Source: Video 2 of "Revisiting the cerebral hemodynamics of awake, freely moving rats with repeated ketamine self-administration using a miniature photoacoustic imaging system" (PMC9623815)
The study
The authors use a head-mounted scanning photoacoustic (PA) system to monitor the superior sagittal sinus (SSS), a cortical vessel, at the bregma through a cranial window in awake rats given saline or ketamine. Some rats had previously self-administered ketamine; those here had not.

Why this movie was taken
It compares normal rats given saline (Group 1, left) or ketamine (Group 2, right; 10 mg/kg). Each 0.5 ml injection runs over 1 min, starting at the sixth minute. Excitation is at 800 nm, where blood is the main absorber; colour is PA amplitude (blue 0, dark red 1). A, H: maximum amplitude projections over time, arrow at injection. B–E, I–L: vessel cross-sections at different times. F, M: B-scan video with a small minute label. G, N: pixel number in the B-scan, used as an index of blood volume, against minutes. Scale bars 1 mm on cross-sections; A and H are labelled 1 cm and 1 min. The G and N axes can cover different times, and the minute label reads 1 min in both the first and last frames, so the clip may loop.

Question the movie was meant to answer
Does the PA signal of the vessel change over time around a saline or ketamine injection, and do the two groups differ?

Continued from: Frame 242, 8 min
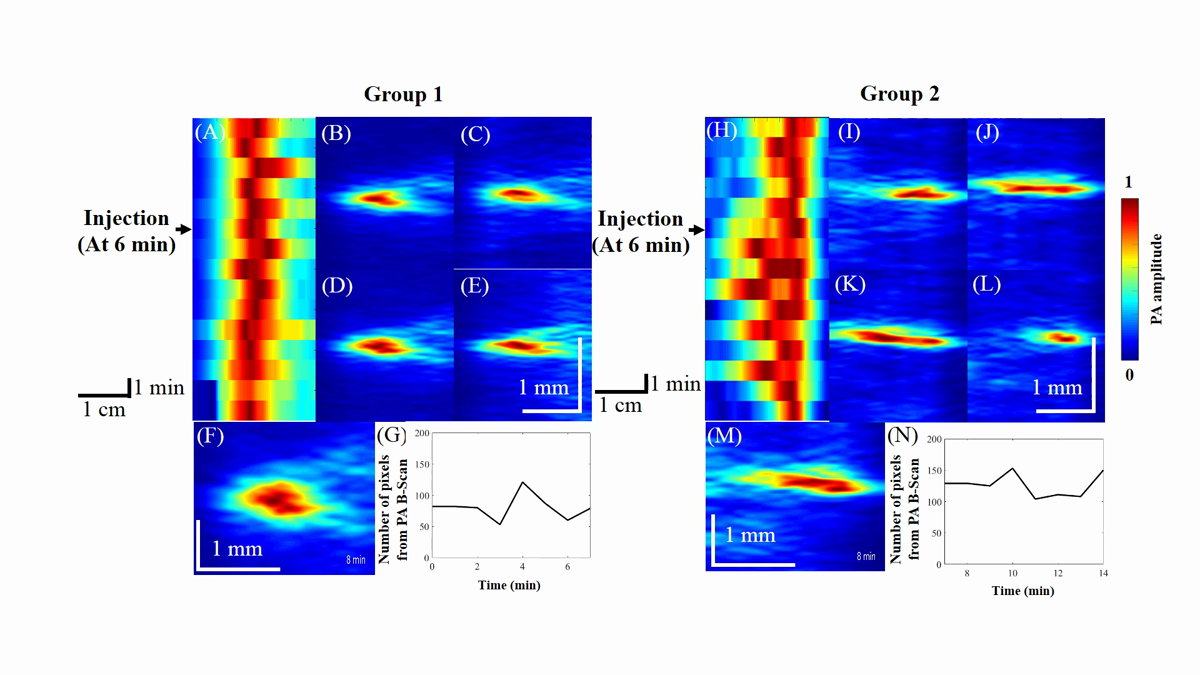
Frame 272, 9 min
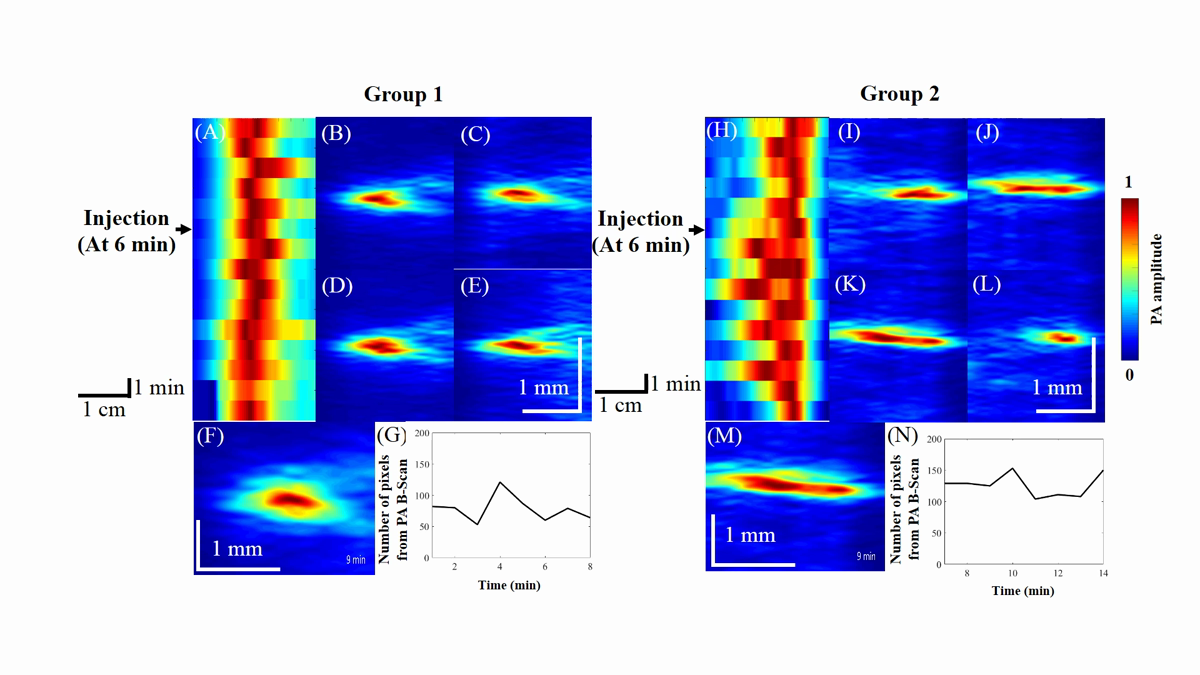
Three minutes after injection began, the ketamine rat's sinus shows its longest continuous hemoglobin band so far, about 1.8 mm at half-maximum against at most 1.4 mm before injection, while the saline rat's strong core shrinks. A ketamine-driven increase in cortical inflow could fill the sinus like this, and the timing suits the cortical response peak reported elsewhere. However, the ketamine rat's index stays nearly flat, about 129 to 125, and the sinus still lies shallower and more tilted than at baseline. The faint signal around the vessel also fades as the band returns. A scan plane cutting the vessel at a different angle is therefore at least as likely as venous filling.

The saline index rises from about 65 to 103 as the core contracts, so the minute-8 hint of divergence does not hold at matched plot minutes. If the plot time runs one minute behind the video label, several saline mismatches disappear, including this one, though minute 7 would then disagree. That offset is only a guess, and the count may simply not follow the displayed profile.

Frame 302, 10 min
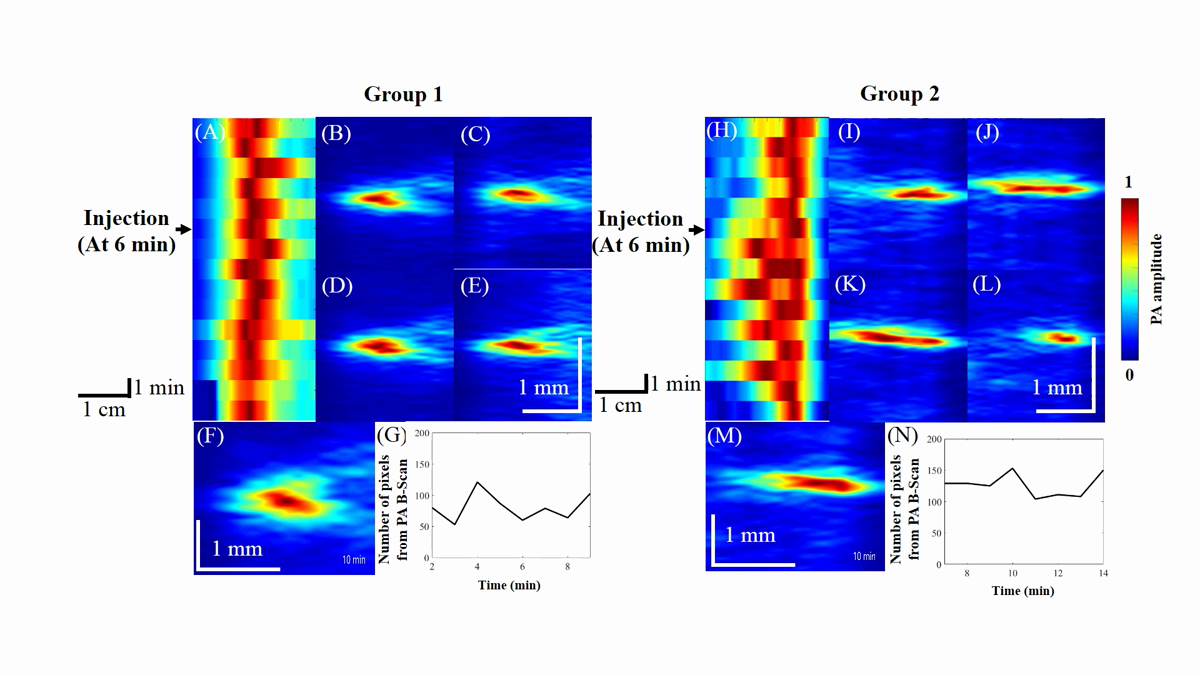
Four minutes after injection began, the ketamine rat's sinus loses its long hemoglobin band, its half-maximum length falling from about 1.8 to 1.3 mm. The signal shortens to a thick core at one end with a weak tail, without the marked diffuse surround of minutes 4 and 8, so rescaling to a weaker peak explains less here. In other awake rats, the same dose given intravenously raised cortical blood volume for more than 50 min (PMC10828511), so fading of the drug is unlikely to empty the sinus within a minute. Changing venous pressure with breathing could shorten the signal, but a rocking scan plane remains at least as likely.

The saline rat's strong core becomes slightly larger and more irregular. At matched times the index contradicts both animals: saline falls from about 103 to 90, while ketamine rises from 125 to its 153 peak. The one-minute offset fits better, giving a saline rise from 65 to 103 and a slight ketamine dip from 129 to 125, but it remains unproven. This profile cannot establish or rule out a real surge.

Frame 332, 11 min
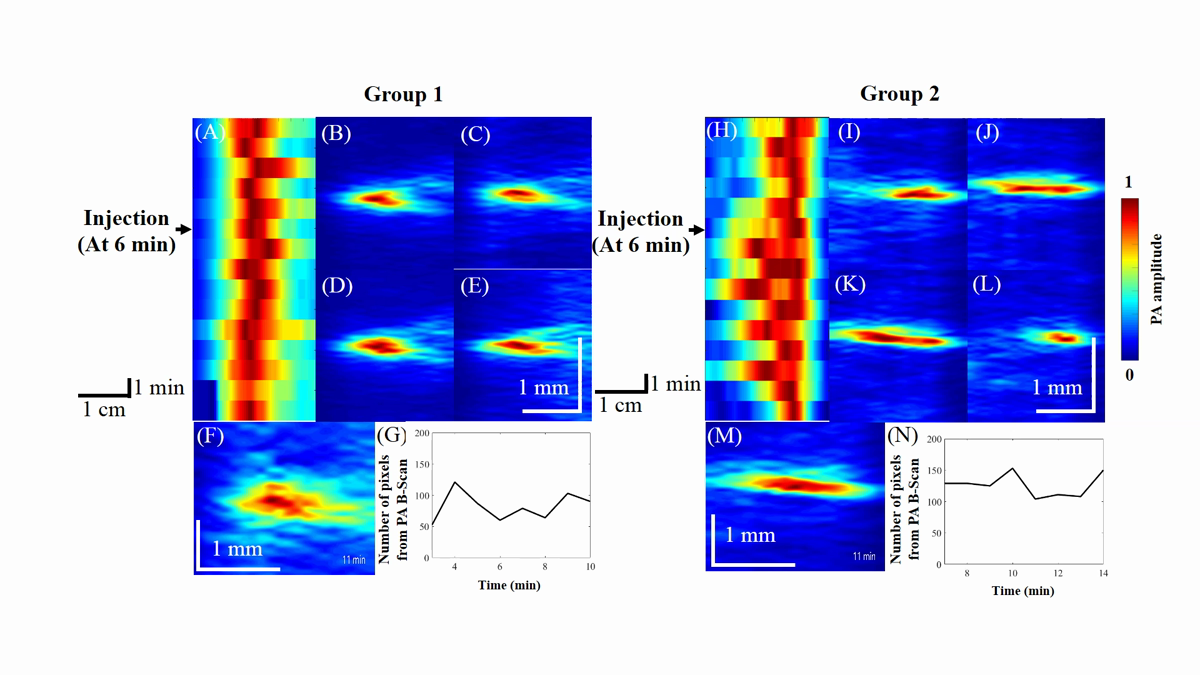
Five minutes after injection began, the ketamine rat's sinus regains a long, continuous hemoglobin band, while the saline rat's strong signal breaks into an uneven core with side extensions. Greater cortical inflow under ketamine could fill the sinus this way. The band is only modestly longer than the one at pre-injection minute 5, about 1.55 against 1.4 mm, and it still lies shallower and tilted, so realignment of the scan plane remains possible.

With the one-minute offset, this band coincides with the ketamine index rising from 125 to its 153 peak; at matched times it would coincide with a fall from 153 to 104. The offset suits this step, but the band is shorter than at minutes 7 and 9, where the offset would give lower counts. The index peak is therefore not tied to the widest sinus signal.

In the saline rat, the extensions could be tributary veins, but signal also rises diffusely around the sinus, which better fits rescaling to a weaker peak or movement. Its index changes little under either timing (103 to 90, or 90 to 93), arguing against marked filling.

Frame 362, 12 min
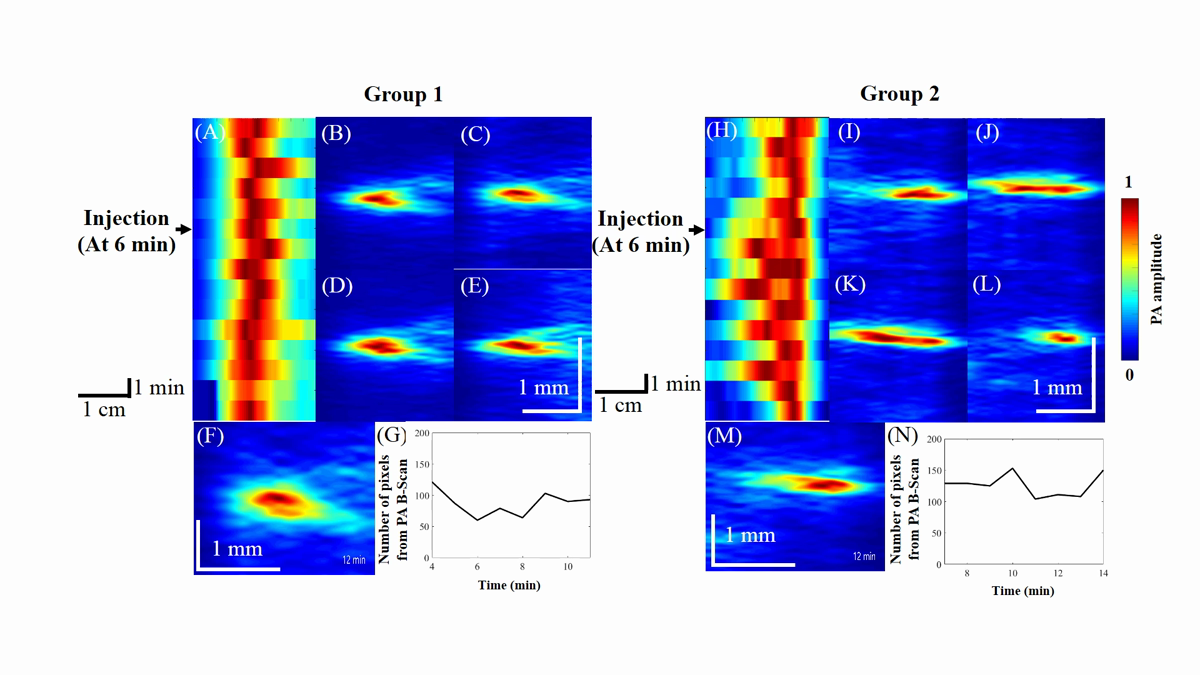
Six minutes after injection began, the ketamine rat's sinus loses its long hemoglobin band, which shortens to a strong core at one end with a weak tail, so the apparent filling at minute 11 was brief. With the one-minute offset, this matches the index falling from 153 to 104, slightly below its injection-minute level near 110; at matched times the index would rise slightly, from 104 to 111. The offset fits this step better, but a few loosely matching steps cannot establish it. Ketamine probably still acts on the brain, so drug clearance is unlikely to explain so quick a drop. A short surge in arterial pressure or cortical inflow followed by venous drainage could, but so could the scan plane tilting again.

In the saline rat, the broken core becomes smooth and rounded, and the side extensions and diffuse surround largely fade. That makes tributary veins at minute 11 less likely and favours movement or rescaling, especially since the index barely changes under either timing (90 to 93, or 93 to 97).

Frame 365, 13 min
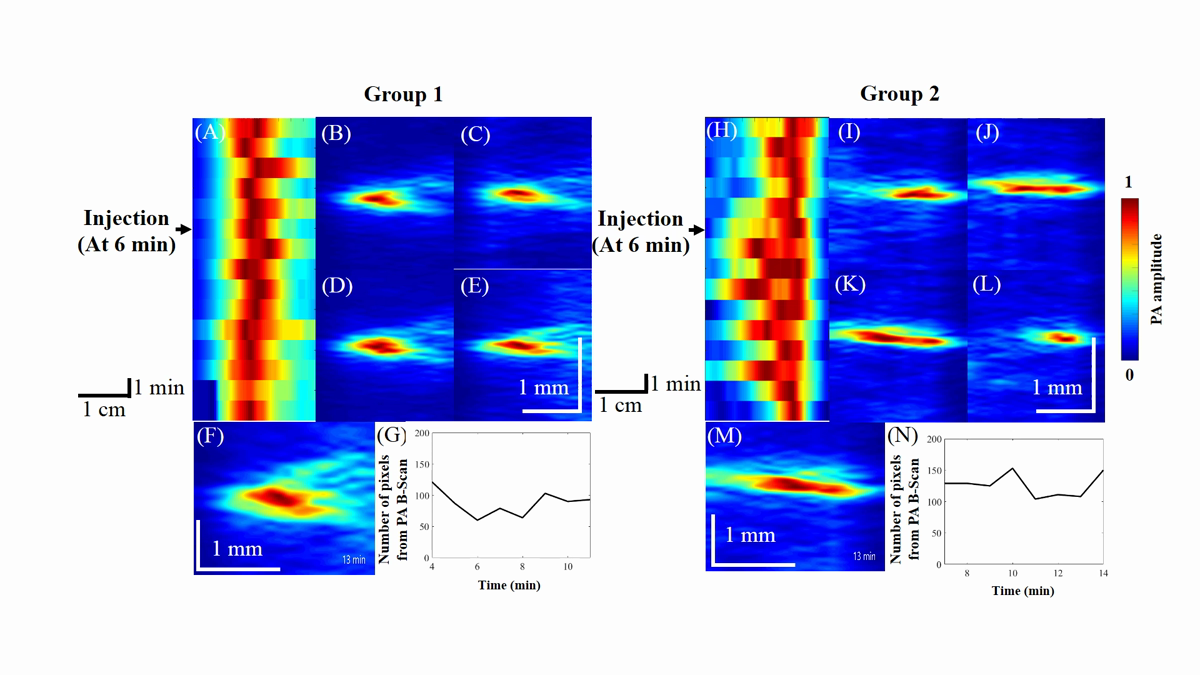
Seven minutes after injection began, the ketamine rat's sinus regains a long, slanted band, its strong hemoglobin core reaching back across the vessel and a weak tail extending beyond it. This repeats the alternation at minutes 9 to 12, and the alternating wide and narrow rows of its summary map fit the same pattern. Ketamine probably still acts on the brain, but a steady drug-driven rise in inflow should not reverse each minute. Rocking of the scan plane fits better, though pulses of venous pressure remain possible. Its index barely changes under either timing (104 to 111 with the offset, 111 to 108 matched), so the longer band is not clear evidence of added blood.

In the saline rat, the strong core tilts and fans out on one side as the diffuse surround returns. A matched fall from 97 to 60 fits this poorly; the offset's 93 to 97 fits better, without indicating marked filling.

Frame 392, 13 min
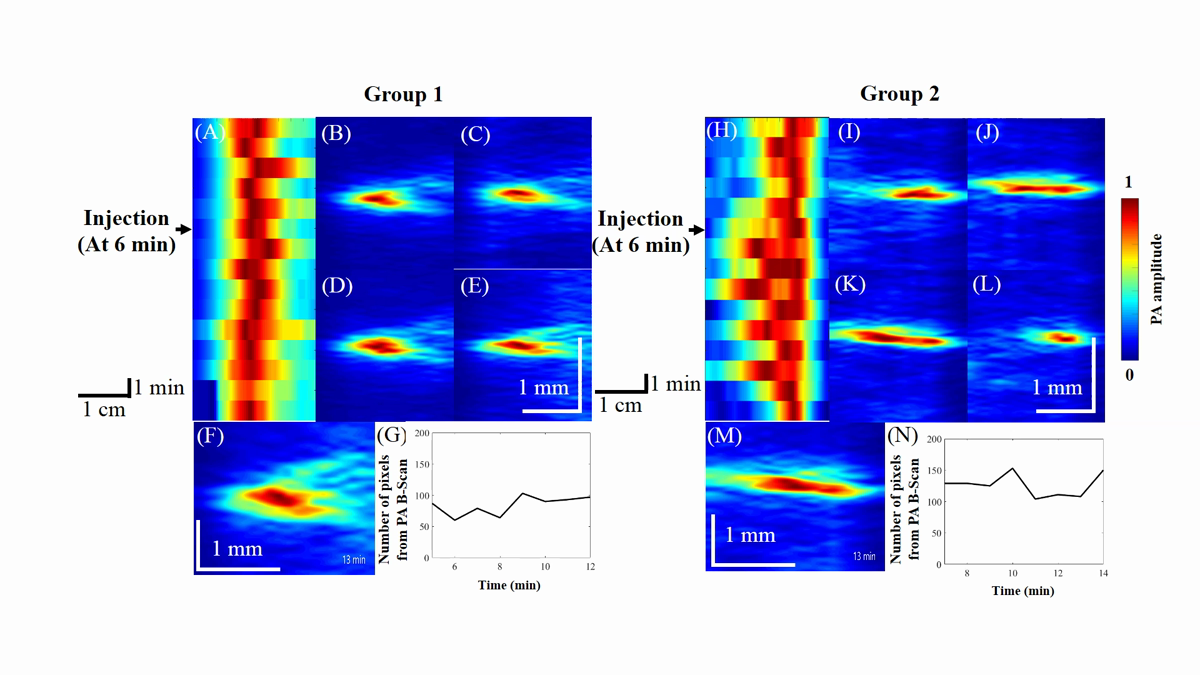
Neither rat's sinus visibly changes over this interval. Both hemoglobin profiles hold at the 13 min label, seven minutes after injection began, so there is no new sign of venous filling or emptying under saline or ketamine. Because each profile represents a whole minute, this stillness does not show that blood content was steady within that minute.

The saline rat's plotted index gains minute 12, but its slight rise from about 93 to 97 was already known and lies well within the awake baseline range. The ketamine rat's record still ends with the climb from about 108 at minute 13 to 150 at minute 14, so it adds no new surge. The plots replay while the profiles stay fixed, so their on-screen progress cannot test the one-minute offset I proposed. That offset remains a guess based on loosely matched shapes and counts, and a lasting ketamine-specific change is still unsupported.

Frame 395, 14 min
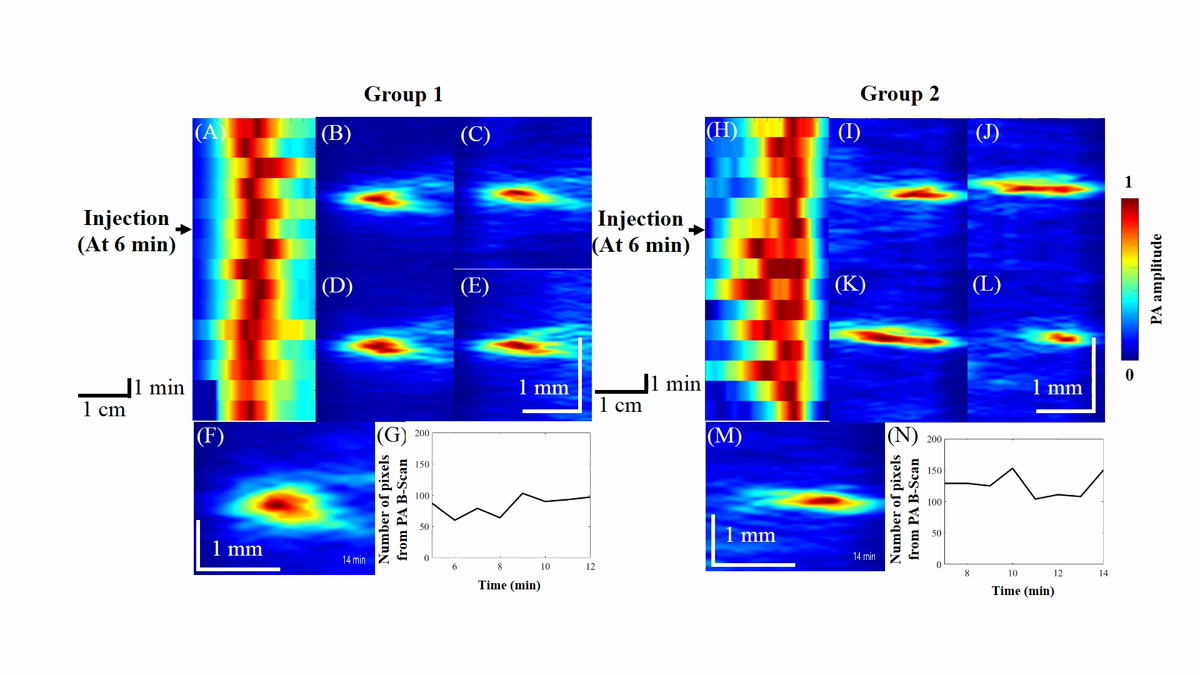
Eight minutes after injection began, the ketamine rat's sinus drops back about 0.3 mm along the depth axis to its pre-injection position, and its long, slanted hemoglobin band levels into a shorter core with weaker tails, about 1.7 to 1.1 mm at half-maximum. The shallow position, tilt and broad signal that appeared around injection thus disappear together. A shared movement of the head or probe explains all three. Fading ketamine-driven inflow could narrow the signal but is a poor reason for so abrupt a shift, and the cortical blood volume response to this dose lasted over 50 min in other awake rats (PMC10828511). The profile gives no support to the plotted late surge from about 108 to 150 at matched times; the offset's small change, 111 to 108, conflicts less.

The saline rat's profile labelled minute 14 is the minute-4 scan shown again, so its rounder, smaller core is not evidence of what the sinus did after saline, and it cannot test either plot timing. The summary map has a separate last-but-one row that differs from this scan. A sustained ketamine-specific increase in sinus blood remains unsupported.

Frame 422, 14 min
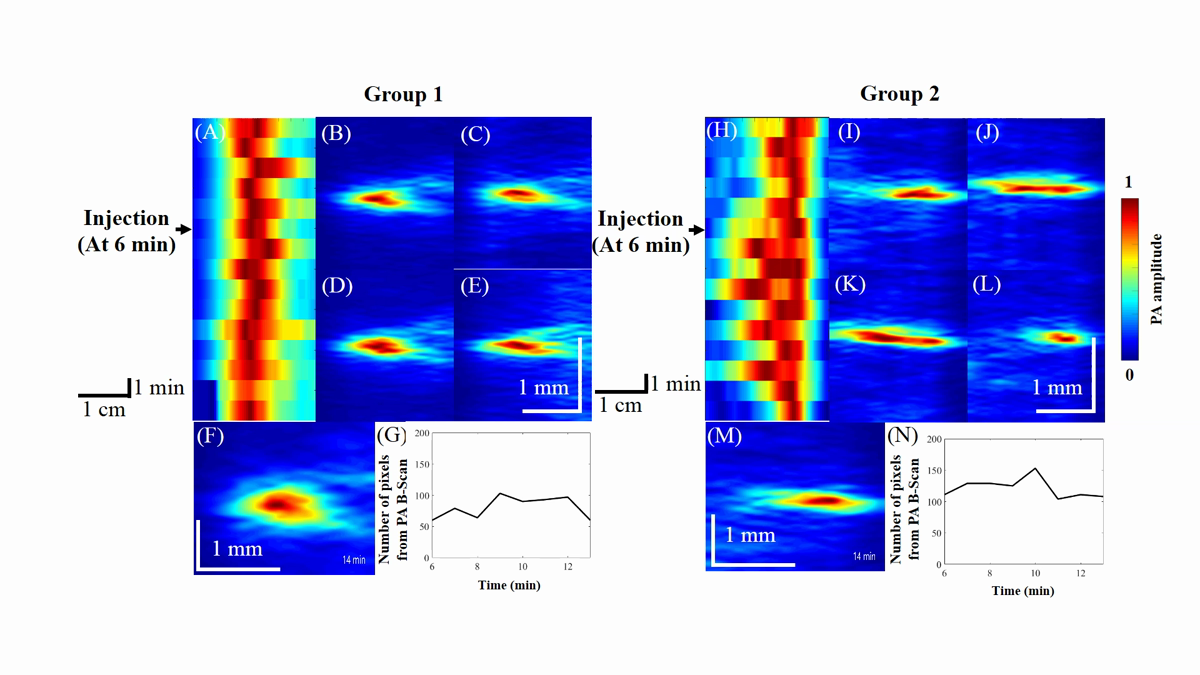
Neither rat's sinus visibly fills or empties over this interval: both hemoglobin profiles hold at the 14 min label, eight minutes after injection began, so they add no evidence for either treatment.

The replaying plots now cover the same span, minutes 6 to 13, and both indices finish near where they began, about 60 after saline and 110 after ketamine. The ketamine rat's rise comes earlier, over minutes 7 to 10, and the saline rat's later, over minutes 9 to 12. An early rise would suit a brief ketamine-driven surge in cortical inflow or arterial pressure, since ketamine enters the brain quickly. But the saline rat's gain is proportionally larger (about 70% against 40% at peak), partly because its minute 6 was low; its post-injection average is close to its baseline. The ketamine rat's plotted baseline has not been shown, so its early rise cannot be separated from spontaneous fluctuation or movement.

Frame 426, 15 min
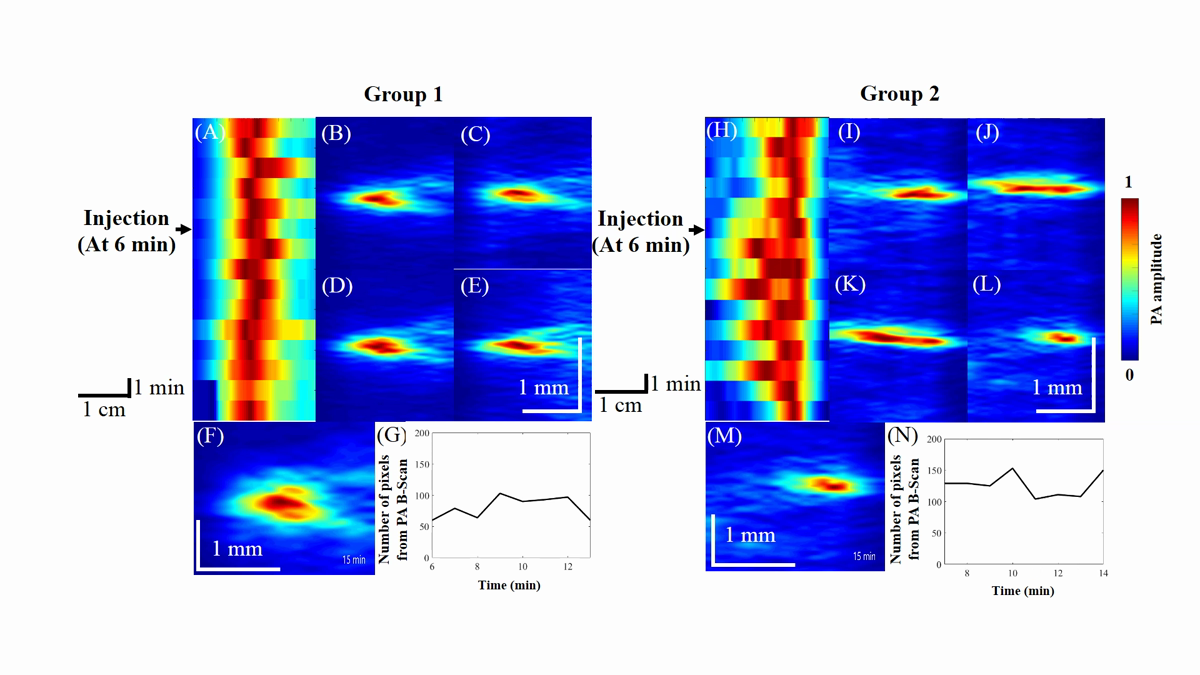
Nine minutes after injection began, the ketamine rat's sinus signal contracts further: its hemoglobin core shrinks to a compact spot about 0.7 mm long at half-maximum, its shortest profile, matching the narrow last row of its summary map. The profile also jumps about 0.3 mm back toward the shallow position it held after injection. Easing cortical inflow could narrow the sinus signal, but the published response to this dose lasts well beyond nine minutes (PMC10828511), and the sinus has now moved abruptly in two successive scans. A tilted or displaced scan plane, or scaling to a changed peak, is therefore likelier than venous emptying.

The index conflicts with real filling. Its late rise from about 108 to 150 meets a shrinking core under either timing: at minute 14 if matched, or now with the one-minute offset. The count therefore cannot be read as sinus size here.

The saline rat's profile labelled minute 15 is the minute-6 scan shown again, so it says nothing about the sinus at the end of the saline record.

